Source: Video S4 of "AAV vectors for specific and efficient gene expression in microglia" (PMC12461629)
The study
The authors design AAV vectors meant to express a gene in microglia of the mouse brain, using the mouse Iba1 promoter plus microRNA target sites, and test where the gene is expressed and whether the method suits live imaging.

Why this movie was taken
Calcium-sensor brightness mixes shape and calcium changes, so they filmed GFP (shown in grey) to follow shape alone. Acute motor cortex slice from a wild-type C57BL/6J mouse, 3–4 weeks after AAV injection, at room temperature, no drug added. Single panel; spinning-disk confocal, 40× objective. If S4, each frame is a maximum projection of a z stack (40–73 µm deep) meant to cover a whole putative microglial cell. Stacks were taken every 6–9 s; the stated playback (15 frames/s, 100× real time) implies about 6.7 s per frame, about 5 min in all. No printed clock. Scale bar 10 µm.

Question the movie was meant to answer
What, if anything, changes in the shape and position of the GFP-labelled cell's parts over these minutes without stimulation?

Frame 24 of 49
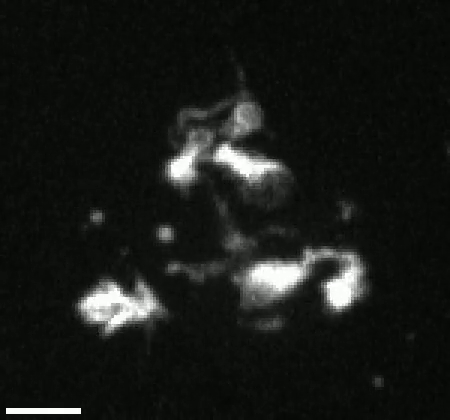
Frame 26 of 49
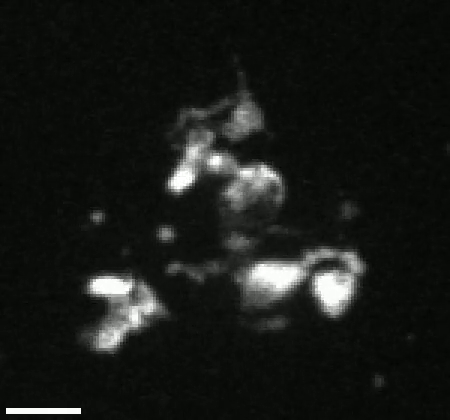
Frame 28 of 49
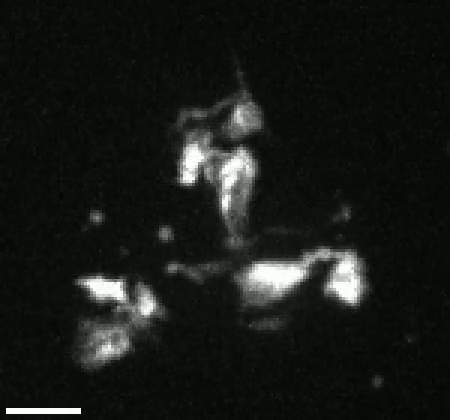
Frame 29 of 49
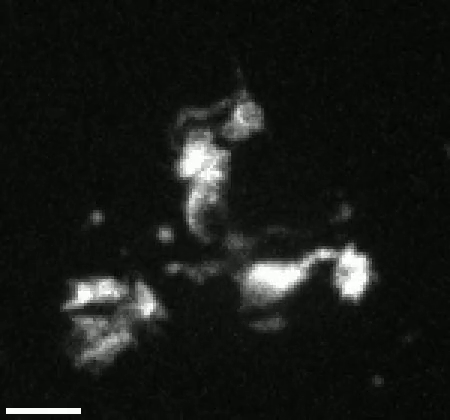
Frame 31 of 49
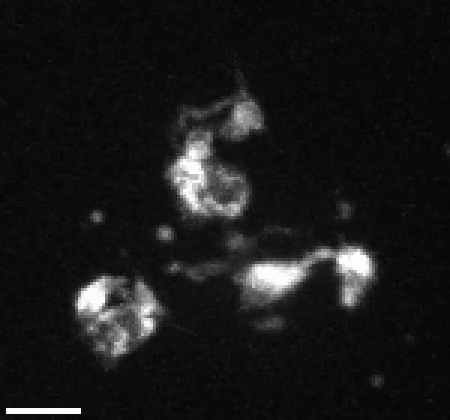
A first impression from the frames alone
A whole lobe swings several µm within one stack interval, too fast for edge growth alone. The tapering lobe beside the outer lobe at frame 28 is joined to it by frame 29, and its tail has swung away from the central swelling. At frames 46-47 the upper crescent leaves the dim block and turns toward the cell centre. The notes put these at about 30-40 µm/min. Inference: stored folds may unroll or pivot around a fixed root, powered by contraction, rather than growing by actin polymerisation. Such fast swings would let a process end sample a volume without building new branches.

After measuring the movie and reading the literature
Microglial lobes appear to swing within seconds
In one unstimulated microglial cell in a brain slice, a bright lobe appears to sweep sideways by about 4 µm in under 7 seconds, but the flattened movie cannot show whether it turned or whether one part shrank while another grew.

The tests that would decide this claim could not be run: depth-resolved volumes faster than one second, a membrane-area measurement, and drugs against myosin or Arp2/3. The one pivot test that could be run, a rigid rotation fit, came out against: a mirror image of frame 28 or 46 fits the next frame as well as the true image does.

The displacement itself is seen. Microglia explore tissue with moving process ends, and this cell has three bright moving masses. In one of them, 2 of 48 steps stand out. From frame 28 to 29 its overlap with itself falls to 0.39 (median 0.68) and its centroid moves about 2.2 µm; frames 46-47 give 0.41 and 2.4 µm. The ridge of the inner lobe shifts by 2.4 µm near its root and 4.9 µm near its tail in 6.7 s, or 35-44 µm/min over the outer half, while reference dots move at most 0.15 µm. Fig S5A fixes the cell and the frame interval. Frames 28-29 are the fast part of a sweep over frames 24-31.

How it moved is untested. Greater distal shift suggests a pivot. Against this, projected area falls by 17% at 28-29, well above the usual 5%, and is steady only at 46-47. Retraction of one lobe beside protrusion of another therefore remains possible.

Two of five other movies contain one swing-like event each, chosen by eye. In S2, in a single plane every 2 s, an arm's axis turns from 34° to -8° in 14 s, then turns back. In S8, after ATP, an attached bar turns from +12° to -20° in two frames and then opens into a faint ring-outlined sheet. Thresholded area rises by up to 28% during both, so neither supports conserved area. The S8 sheet and the dim rimmed disc at frames 30-31 make tilting or folding lamellae my preferred reading (inference).

Contraction and unrolling have no evidence here. 'Too fast for edge growth' is only suggestive: leukocyte sheets grow at 11.9±5.4 µm/min, but a tilting sheet or travelling fold can move a projected ridge faster than an edge grows (inference).

The source paper circles these lobes as areas of pronounced motility without speeds or swings. The nearest paper opened, on neutrophil-like cells, already describes free-standing sheets and their sweeping of volume. What is left as new is a fast sideways displacement in one microglial cell in tissue. Limited abstract searches found no measured equivalent, which is weak evidence.

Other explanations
1) True pivot or unrolling of stored membrane about a fixed root (about 15%). For: displacement rises from 2.4 to 4.9 µm away from the root; the S8 bar stays attached at one end while turning. Against: mirror control fits as well; projected area changes in the main movie (-17%), and in S8 (852->1088 px, +28%, frames 97->99) and S2 (837->1068 px, +28%, frames 4->10). Contraction untested.
2) Separate retraction of the inner lobe and protrusion of the outer lobe, perhaps at different depths (about 17%). For: two lobes at frame 28 and one mass at 29, no intermediate image, unusual area loss. Against: similar curved outline and progressive sweep over 24-31.
3) Stack-time skew, drift or splice (about 3%). For: 28 planes at 200 ms take about 5.6 s of 6.7 s (inference). Against: dots still; S2 shows turning in a single plane, though a structure crossing the focal plane could mimic it.

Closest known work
Nearest opened: PMC5614560. Neutrophil-like HL-60 pseudopods are thin (<0.75 µm) free-standing sheets and rosettes growing at 11.9±5.4 µm/min; a sheet 'can sweep out a comparable volume' to a bleb. Same: likely geometry and the volume-sampling idea. Left as new: only a sideways displacement, of about 4 µm in 6.7 s, in a microglial process end in tissue.
PMC7250868 (opened): spinal-slice microglia form transient phagocytic cups, and control cells keep surface area within ±5% over 30 min. Same: transient cups in slices. Differs: about 1 min volumes, no swing seen in passages read.
PMC13365027 (opened, no match to search words).
Only abstract openings seen: PMC6705860 (actin waves in crawling microglia), PMC8960877 (filopodia rotate and coil), PMC7374753 (fibroblast twines swing freely in 3D, full statement in abstract).

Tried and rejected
Rigid rotation as proof of pivoting: failed its mirror and unrelated-pair controls. Near-constant projected area as a general feature: dropped, because it holds at 46->47 only (-3%) and not at 28->29 (-17%), nor in the S2 and S8 events (+28%). Whole-frame advance distances across movies: inflated by separate objects and noise, up to 689 µm/min in S2. First dot and block drift boxes were misplaced and replaced. Summed intensity as volume: not used, since these are saturated maximum projections.

